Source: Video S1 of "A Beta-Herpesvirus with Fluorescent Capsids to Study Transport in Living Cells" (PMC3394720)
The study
The authors build mouse cytomegaloviruses (MCMV) that carry, besides the normal small capsid protein (SCP) gene, an extra copy fused to a fluorescent protein. They test these viruses in cell culture and use them to follow single virus particles by live microscopy.

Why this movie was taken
It belongs to the early, virus-entry part of the work, where particles outside the cell were filmed to set up the tracking method. M2-10B4 mouse bone marrow stromal cells were seeded at low density on glass-bottomed dishes and given gradient-purified S-GFP-SCP virus at a multiplicity of infection of 100; filming began directly afterwards. There is one panel, an overlay: grey is differential interference contrast (DIC), showing the cell and its protrusions; green is GFP fused to SCP, meant to mark viral capsids (488 nm excitation). No drug treatment is mentioned. Recorded at 1.8 frames per second; the printed clock runs from 0 to 222 s. Scale bar 10 µm.

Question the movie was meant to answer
Where are the green virus particles relative to the cell and its protrusions, and does their position change over time, and if so how?

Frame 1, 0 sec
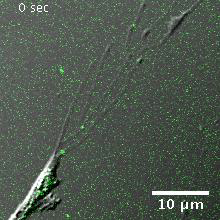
A bone marrow stromal cell is meeting MCMV at the outset of infection, reaching over the glass with long, thin protrusions that enlarge the surface a virus can land on. Each infectious particle is an enveloped virion, and GFP-SCP sits on the capsid inside, so the spots should report capsids whether the particle is outside or inside the cell. In cytomegaloviruses generally, envelope glycoproteins first catch on surface heparan sulfate, then engage receptors and drive fusion, at the plasma membrane or after uptake. Other viruses are known to "surf" along filopodia toward the cell body, carried by actin flowing rearward; whether MCMV does so here is what the movie can test.

At 0 s, the tapered cell body ends in several fine processes, either filopodia or retraction fibres left by a withdrawing edge. One GFP-SCP spot lies where the processes meet the body, another farther out near a faint fibre, and a third near a distal process; a bright one beside the fibres has no visible process under it and is probably stuck to glass. Each could be one virion or a clump. Signal within the body may be autofluorescence or early-bound virus, and the fine speckle everywhere is mostly detector noise. One frame cannot show binding or transport.

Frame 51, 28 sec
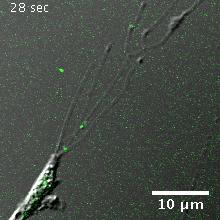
The processes appear to hold virus particles against free diffusion, but nothing is yet being carried toward the cell. A freely diffusing virion would leave its spot within seconds, whereas the middle GFP-SCP particle, now seen to lie on a fine process, moves about 1 µm outward, mostly in the first 6 s, holds there until about 26 s, then slips back about 0.8 µm within roughly 2 s, with no net progress. A long hold followed by an abrupt return suits weak attachments that grip and let go, or a process that flexes with the particle on it. The particle where the processes meet the body wavers by only 0.2–0.3 µm for about 17 s, then moves about 1 µm outward along a process within 3–4 s and stays there. This is opposite to surfing on retrograde actin flow; sliding on loose attachments or shifting of the process itself could explain it.

The distal particle and the one on bare glass barely move, so stage drift is not the cause. The membrane lobe beside the body changes shape, probably through actin-driven ruffling. The body's signal shows no clear gain, so these frames give no evidence of uptake.

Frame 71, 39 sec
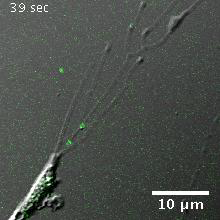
The particle nearest the cell body is still moving away from the cell, so its earlier outward shift was the start of a longer run, with at most a pause, rather than a move to a new resting place. It covers a further 1.3–1.4 µm in 11 s, about 0.12 µm/s, in small outward steps without a clear reversal. Its gap to the middle particle narrows from roughly 5 to under 4 µm, and by 37–39 s a fine process visibly links the two.

The middle particle hardly moves. If both sit on that process, wholesale extension or sliding of it is unlikely; local membrane movement or sliding on weak attachments remains possible. An outward myosin coupled through the membrane is only a guess, and a short one-way drift along the fibre could still be chance. Retrograde-flow surfing would carry the particle the other way. The distal and glass-bound particles stay put, and nothing visibly enters the body.

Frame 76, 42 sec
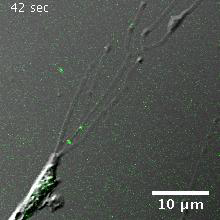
The particle nearest the cell body has stopped its outward run and is holding its place on the process. At its earlier 0.12 µm/s it should have gained about 0.35 µm, but its GFP-SCP spot stays within about 0.1 µm. This stop-and-go motion fits intermittent sliding on multiple weak attachments, or local membrane movement that has ceased, better than steady transport, though 3 s is too short to exclude a brief pause.

The middle particle sits about 0.3 µm closer to the cell, within its earlier back-and-forth range, so this is not yet retrograde surfing. Its signal becomes fainter and more spread out, most simply because the flexible process carries it slightly out of focus; that need not mean capsid loss or uptake. The distal and glass-bound particles remain anchored. A new spot appears at the edge of view, well away from the body, and persists to 42 s, so it is probably a virus particle drifting in from the medium.

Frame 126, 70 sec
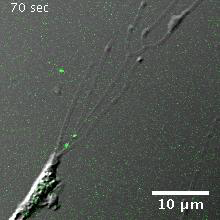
The middle virus particle has now made real inward progress along the processes, but in jumps and reversals rather than on a steady conveyor. It slides about 1.9 µm toward the body between 42 and 46 s (near 0.5 µm/s), drifts back about 1.2 µm by 60 s, then returns inward. Its small inward shift and smeared GFP-SCP signal at 42 s were therefore probably the start of this run, not just defocus.

The particle nearest the body ends its outward trip and retreats about 0.9 µm in two small steps. From 46 to 51 s the two move in opposite directions, so one moving fibre cannot easily carry both. In other cells, filopodial retrograde flow usually runs below 0.1 µm/s, too slow for the fast slide. Virions diffusing with mobile receptors, or sliding on weak attachments, fit better; after 60 s both shift inward, so flow or fibre movement may contribute.

The glass-bound particle stays fixed. The distal particle's signal fades, through bleaching, defocus or detachment. Neither tracked particle has reached the body.

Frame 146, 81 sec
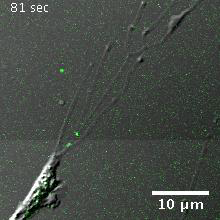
Both virus particles have slipped back away from the cell body, so the shared inward shift after 60 s was not the start of sustained retrograde transport. Each ends about 0.5 µm farther out after 11 s, near 0.05 µm/s on average, while the glass-bound particle moves only about 0.1 µm. The particle nearest the body makes most of its shift by 76 s and then wavers; the middle one advances mainly after that. Their gap stays near 2 µm, narrowing only slightly before recovering.

Similar displacement in one direction could mean that the particles now ride the same flexing process, but the staggered timing suits small, separate slips on weak attachments or mobile receptors just as well. An unlabelled granule near the fibres wanders about 2 µm in the same period, as loose material does, so both virions remain tethered.

The distal particle's GFP-SCP signal returns at its old place on the distal process at about 77–79 s, then weakens again by 81 s. It is therefore still bound there, and its fading was probably a change of focus rather than bleaching or detachment. Neither tracked particle reaches the body, and its signal shows no clear gain, so uptake remains unsupported.

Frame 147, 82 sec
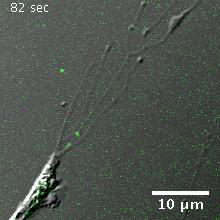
Both virus particles are pausing on the cell's processes after their outward slips. In this 1 s step the middle GFP-SCP particle stays in place, and the one nearest the body shifts only about 0.2 µm inward, within its recent wavering. So the outward drift has not continued, but this is too brief to call a reversal.

The processes are easier to trace here, probably from a cleaner image rather than new growth. The two particles line up with a thin inner fibre that runs outward between two clearer ones, although it is faint between them. Sharing one fibre could explain their similar outward shift up to 81 s, while their earlier opposite motion still requires some independent slipping along it. The nearer particle's spot is stretched along the fibre, which could reflect motion during exposure, defocus or two adjacent capsids.

The unlabelled granule moves about 0.5 µm in the same second, as expected for looser material. Neither particle enters the body.

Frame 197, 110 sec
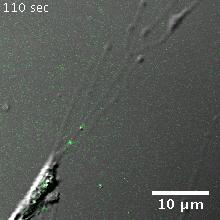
The cell's processes still hold both virus particles, but these keep creeping outward, so retrograde surfing toward the body looks less likely. The middle GFP-SCP particle moves 1.5–1.9 µm out by 105 s (roughly 0.08 µm/s), then slips back slightly. The one nearest the body first retreats about 0.4 µm, steps out about 1 µm between 86 and 96 s, slips back about 0.5 µm around 99 s and regains this by 103 s. Their gap widens from about 2.6 to 3.2 µm while the fixed knobs farther out along the fibres stay put, so neither stage drift nor rigid movement of one shared fibre explains both paths. Independent slipping on weak attachments or mobile receptors remains likelier.

From about 100 s the processes and the glass-bound particle blur together, while both tracked spots stay fairly sharp. This suggests a focus shift that leaves these virions in view, probably because they sit above the glass. The glass-bound particle therefore need not have detached.

With the same shift, another GFP-SCP spot becomes visible beside the lower body, under the membrane lobe, and stays there to 110 s. It is probably a virion already resting on or near the cell that has come into focus, though a new arrival is possible. Other GFP-SCP particles pass beyond the fibres between about 84 and 99 s, as expected for unbound virus. The signal within the body weakens, through bleaching and defocus, so it offers no sign of uptake.

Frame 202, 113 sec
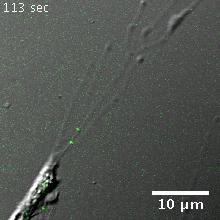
The virus particle farther from the body has slid back toward the cell while the nearer one holds its place, so they are again moving independently. The farther GFP-SCP spot covers about 0.7 µm in 3 s (near 0.2 µm/s) as two short slips around a brief halt; the nearer one shifts 0.1–0.2 µm at most. Their gap closes from about 3.2 to 2.5 µm, while the knobs along the outer fibres stay fixed.

A moving fibre carrying both cannot explain this, and in other cells filopodial retrograde flow is usually slower. Slipping on weak attachments or mobile receptors still fits best. Part of the shift is sideways, so the fibre may also be flexing.

The process joining the body to the nearer particle is now distinct, probably through better focus, and supports attachment there. The farther particle shows DIC relief for most of the interval, so it may be a clump or a multicapsid virion, which MCMV can form. Neither enters the body.

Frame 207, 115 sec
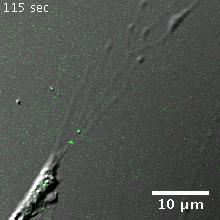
The farther virus particle finishes a small slip toward the cell and then stops, so the inward slide seen up to 113 s again fails to become sustained transport. Its GFP-SCP spot shifts about 0.3–0.4 µm, mostly by 114 s, then holds to within the measurement jitter. The nearer particle stays at the tip of the traceable process, narrowing their gap from about 2.5 to 2.2 µm. This brake-and-release behaviour continues to favour slipping on weak, renewable attachments, such as heparan sulfate or mobile receptors, over a shared actin conveyor, though local fibre flexing could produce a step this small.

A granule away from the fibres provides a control for free motion: it jumps roughly 1.7 µm in the last half second, while both virions stay tethered. A GFP-SCP spot with DIC relief appears beyond the fibres at 115 s, possibly a loose virion or clump, but one frame cannot establish attachment. Neither tracked particle enters the body.

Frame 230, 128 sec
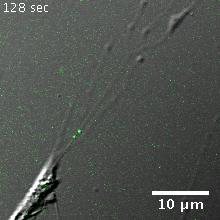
The nearer virus particle slides outward along its process toward the farther one, which holds its place. The nearer GFP-SCP spot stays put to about 118 s, creeps 0.3–0.4 µm by 124 s, then covers another 0.6 µm or so by 128 s (near 0.15 µm/s). The farther one wavers by only 0.2–0.3 µm, so their gap falls from about 2.3 to 1.2 µm. A process can now be traced from the body to both particles, which strengthens the case for a shared fibre: one virion slips along it while the other stays anchored. Rigid fibre movement or retrograde flow cannot explain that, but mobile receptors or weak, renewable attachments can. The nearer spot dims and stretches along the fibre at 124–126 s, probably through motion or defocus, then sharpens.

Another GFP-SCP particle appears beside a neighbouring fibre at 124 s, looks double at 126 s and is gone by 128 s, as if it failed to stick or left focus. The spot seen beyond the fibres at 115 s has also gone, so it was probably loose. Neither tracked particle enters the body.

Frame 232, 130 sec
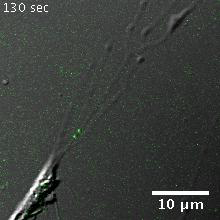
Both virus particles are now held side by side on the cell's process, and the nearer one has at least paused after its outward slide. At its recent 0.15 µm/s it should have gained roughly 0.2–0.3 µm, but both GFP-SCP spots stay within about 0.1 µm and their gap remains near 1.2–1.3 µm. The pair has neither merged nor begun to travel together, and the process can still be traced from the body to the nearer virion. The pause fits the brake-and-release pattern of weak, renewable attachments, though the expected step is so close to measurement jitter that this interval cannot rule out slow continued creep.

Loose material again sets the comparison: the unlabelled granule near the fibres shifts about 0.4 µm, and another drifts into view by about 1 µm while the virions hold. Neither particle nears the body, whose signal shows no clear gain.

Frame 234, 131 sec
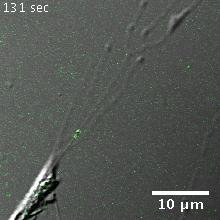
The two virus particles stay held side by side on the cell's process and show no clear transport in this second. Their GFP-SCP spots sit about 1.2–1.3 µm apart until the last step, then lie near 1.0 µm apart and partly run together. The nearer one gains at most 0.1–0.2 µm, and the farther one shifts by about as much in return. That is close to measurement jitter, so the nearer virion may be creeping on, but contact, clumping or fusion of the pair is not shown.

The process can now be followed as a fine line from the body right up to the pair, and the outer fibres are also clearer, probably as focus moves back toward their level. Beyond the fibres, GFP-SCP haze condenses into a compact spot, so a particle already there may simply have come into focus. A loose granule meanwhile drifts about 0.9 µm and blurs, while the virions remain tethered. Neither enters the body.

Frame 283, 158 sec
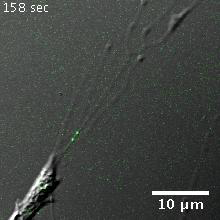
The two virus particles meet on the cell's process and then separate, so they are neither fused nor locked into a stable clump, and they may have passed each other. By 135 s their GFP-SCP signals form one unresolved spot, which shifts 0.7–1.0 µm toward the body by 140 s. Two spots reappear by 143 s, about 1 µm apart, nearly merge again at 151–154 s, and lie about 1.4 µm apart at 158 s. Until 134 s the sharper DIC relief belongs to the outer particle, but from 143 s it belongs to the inner one, which is also the dimmer of the two in GFP-SCP. That suggests an exchange of places, though refocusing of two similar particles could imitate it. Two virions passing on so thin a fibre would have to slide around it or use neighbouring fibres, which suits loose, mobile attachment.

The shared inward shift does not last: the outer spot ends within about 0.4 µm of the outer position at 131 s, the inner spot about 0.6 µm closer to the body than the inner position then. This back-and-forth again favours weak, renewable attachments or mobile receptors over retrograde surfing.

The cell remodels independently: its membrane lobe thins to a short projection with a hair-like process hanging from it, probably through actomyosin activity. The GFP-SCP spot under this lobe dims early, is clear again from 139 s, and vanishes by 157 s. The body's patchy signal still gives no evidence of uptake.

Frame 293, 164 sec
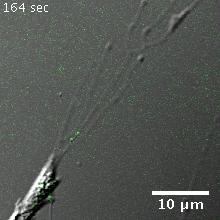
The two virus particles stay held on the cell's process, with no net transport. Their GFP-SCP spots draw slightly together by 161 s, then lie about 1.5 µm apart from 163 s. The shifts are only 0.2–0.3 µm, near measurement jitter. Both dim by 164 s as the fibres sharpen, so a focus change is a simpler cause than capsid loss.

The new event is at the body, where a GFP-SCP spot appears by 160 s at the small flank projection, brightens by 161 s and remains to 164 s. The spot that lay under the membrane lobe until about 156 s is gone, and the new one lies roughly 1.6 µm from its place. The simplest reading is that the same virion moved with the shrinking lobe, or slipped along it to the projection. It is not seen in transit, so a separate virion arriving from the medium or coming into focus remains possible. Holding there for a few seconds suggests attachment, not entry. The bright patch inside the body becomes more scattered over the same period, so it shows no uptake.

A hazy GFP-SCP signal beside the fibres stays in place from 159 s, consistent with an out-of-focus, glass-bound particle.

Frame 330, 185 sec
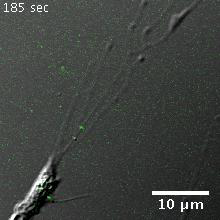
The cell swings a thin flank process through roughly a quarter turn, while the two virus particles on its long process drift apart and then partly close up, without transport to the body. The flank process already points away from the body at 164 s. From 171 to 173 s its outer part curves away first while its base still points the old way; by 181 s the whole process has swung round, about 7 µm long once its tip is in view. It pivots rather than grows, so it is attached at its base but not along the glass. A tip that leads suggests passive bending more than a stiff filopodium turned at its root. Steady flow is not evident, though: a loose granule nearby drifts toward the cell while the tip swings away from it. The GFP-SCP spot near its base stays put, which strengthens the case for attachment but not for entry.

On the long process, the outer virion slides about 1.4 µm outward by 177 s, then stops. The inner one slips about 0.5 µm toward the body by 173 s, so their gap reaches about 3 µm; it then slides 0.8–0.9 µm outward by 185 s, leaving them about 2.2 µm apart. The inner particle keeps sharp DIC relief throughout while its GFP-SCP signal fades, so it is the same virion or clump, probably with its fluorescence out of focus rather than its capsid lost.

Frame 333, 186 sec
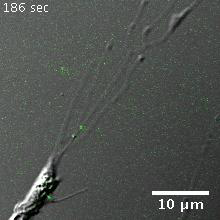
The cell's flank process keeps swinging with its tip in the lead. After a short hold, the tip moves a further 1.0–1.4 µm toward the long processes in about 1 s, while the basal stretch hardly turns, so the process curves more strongly. A filopodium driven from its root should have a tip that lags against the medium. This again favours a passive, flexible process moved by the medium around it, though tilting through focus could add to the curve. The GFP-SCP spot near its base does not move, as expected for a virion held on or beside the body; entry is still not shown.

On the long process, the outer virion shifts by 0.2 µm at most, and its spot spreads as the fibres sharpen, probably through focus. The inner particle shifts about 0.2–0.3 µm and keeps its sharp DIC relief, so it is still tethered although its GFP-SCP signal is almost gone.

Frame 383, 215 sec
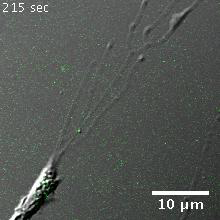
The cell's long process still holds its two virus particles, and shortly before 215 s both slide outward together. Until 210 s they stay 2.0–2.6 µm apart, with only small shifts. Then, between about 211 and 214 s, the inner and outer virions each move about 0.9 µm away from the body, at roughly 0.3–0.5 µm/s. Simultaneous slides of similar size suit movement of the shared process, or a push from the medium, better than two chance slips. By 215 s only the inner one remains a compact GFP-SCP spot; the outer one blurs and fades while still moving outward, so it has probably left focus, though detachment is possible. The inner particle also regains GFP-SCP signal by 191 s, as expected if its earlier dimming was focus.

The flank process swings on until it lies against the body at 190–191 s, then is no longer traceable, so folding, retraction or defocus are all possible. The virion at its base stays put to 196 s, then lies about 0.8 µm inward, overlapping the body edge, from 200 s. Movement with the remodelling membrane would suffice; uptake is possible, but this projection cannot separate virus on the cell from virus inside it.

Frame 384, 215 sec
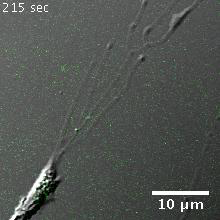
The cell's long process still tethers the remaining sharp virus particle, and the second one is probably returning to view farther out. A hazy GFP-SCP patch now lies along the fibres about 3 µm outward of the sharp virion. It sits within about 0.5 µm of where the outer virion was last seen, moving outward, about 1 s earlier, so it is probably that virion out of focus. One diffuse patch in a single frame could also be a loose particle.

The sharp virion shifts by about 0.2–0.4 µm in roughly half a second, mostly across the fibre rather than along it. That fits local flexing or wobbling on a loose tether better than transport. Its GFP-SCP signal weakens while its DIC relief and the fibres sharpen, so refocusing may account for part of the shift and does not imply capsid loss. The body's patchy signal only fluctuates, giving no sign of uptake.

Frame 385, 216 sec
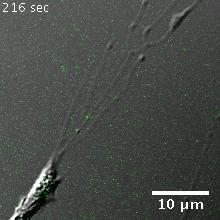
The cell's long process now appears to hold two virus particles again, because the hazy GFP-SCP patch farther out condenses into a more compact spot without changing place. A loose virion would probably have wandered over this interval, as the unlabelled granules did earlier. The outer spot instead stays about 2.9 µm from the inner one and lies along the traceable fibres. This strengthens the view that it is the outer virion returning to focus after sliding farther out, although its identity cannot be proven across the gap.

The inner virion shifts only 0.2–0.3 µm, again mostly across the fibre, which suits a flexing process or a loose tether and is close to measurement jitter. It keeps its DIC relief while its GFP-SCP signal stays weak, so the particle is still there even though its fluorescence varies. Neither virion moves toward the body, where the signal only fluctuates and gives no sign of uptake.

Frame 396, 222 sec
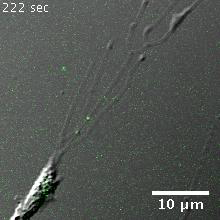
The cell's long process holds both virus particles to the end, and the inner one makes one more short slip toward the body and partly back. Its GFP-SCP spot moves about 0.7 µm inward between 218 and 221 s, then returns about 0.3 µm by 222 s. The outer virion stays within about 0.2 µm, so the gap opens from 2.9 to roughly 3.5 µm and closes to about 3.1 µm. Its sharpening into a bright, steady spot strengthens the case that it is a bound virion that had been out of focus. The haze beside the fibres likewise condenses in place, probably the glass-bound particle returning to focus.

Over 222 s, these virions moved back and forth, mostly independently, and neither was delivered to the body. Weak, renewable attachments or mobile receptors, with some fibre flexing, still fit better than sustained actin-driven surfing. GFP-SCP signal also remains at the body edge where the flank virion came to lie, but it cannot be told from virus inside. The body's overall signal is well below its level at the start, so entry remains unshown.

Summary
MCMV virions can land on a stromal cell's thin processes, as well as on its body, and bind there before entry; GFP-SCP reports their capsids. From 0 s, two particles lie on or beside these processes and stay there, while unlabelled granules wander past. The nearer one moves about 1 µm outward at 17–20 s and then runs on at about 0.12 µm/s (28–39 s). The farther one slides inward at about 0.5 µm/s (42–47 s), then partly back. Both creep outward by 110 s, close to about 1.2 µm apart by 128 s, overlap at 135 s and separate again by 143 s, possibly having changed places. Both slide about 0.9 µm outward together at 211–214 s.

Until they overlap, their 5-s steps are uncorrelated and their mean squared displacement grows steadily with time, as in a slow random walk along the fibre (roughly 0.01–0.03 µm²/s). Weak, renewable attachments or mobile receptors, plus fibre flexing, fit this best, but no attachment molecule was tested. A GFP-SCP spot beside the lower body (about 100–156 s) gives way to one at a flank projection (from 160 s), where a thin process sweeps round (171–191 s). Entry is never shown.

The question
The movie answers this partly. GFP-SCP particles occupy three places: on the processes, both near the body and at a distal knob (to about 90 s); at the body's flank, under a membrane lobe, then at a projection and finally at the body edge; and apart from the cell, where one stays nearly fixed and is probably stuck to glass. The two tracked on the processes move back and forth, mostly independently, in slides of about 0.3–2 µm with pauses. Comparing 0, 81, 128, 185 and 222 s shows their changing gap; 42–47 s shows the fast inward slide. Neither is carried to the body. Identity is uncertain after the overlap at 135 s, focus shifts hide particles, and the body's patchy signal, which declines, cannot distinguish bound from internal virus.

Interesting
First, the virions diffuse along the processes rather than surf. Directed surfing on retrograde flow runs at about 2 µm/min for human papillomavirus, which also shows random one-dimensional motion on the same protrusions and sometimes switches from random to directed [PMC2518865]. MCMV here may be in that random phase; 222 s and two particles are too few to exclude a later switch. If the pair kept its order, the two end about 4 and 1.5 µm farther out after allowing for 0.5 µm of drift; if they changed places, one went about 7 µm out and the other nearly 2 µm in. Track many virions for longer with labelled actin, under controlled flow, with myosin or actin inhibitors and heparinase.

Second, the flank virion may move with the membrane. The lobe shrinks as the spot beneath it vanishes and another appears about 1.6 µm away; later the spot shifts 0.8 µm to overlap the body edge. Membrane remodelling might bring virus to the body, but the transfer is not seen. The process sweep is clear and looks passive, because its tip leads; virus delivery is speculative. Use membrane and actin labels, 3D imaging, and an acid wash to remove external virus.

Third, one particle has sharper DIC relief but often dimmer GFP-SCP. This sharper particle is usually the outer one before 135 s and the inner one afterwards, which suggests the two passed each other on the fibre. It could be a clump or carry fewer labelled capsids, or focus could mimic the difference; confidence is moderate to low. Two-colour virus would settle the order, and correlative electron microscopy with an envelope label the particle type.

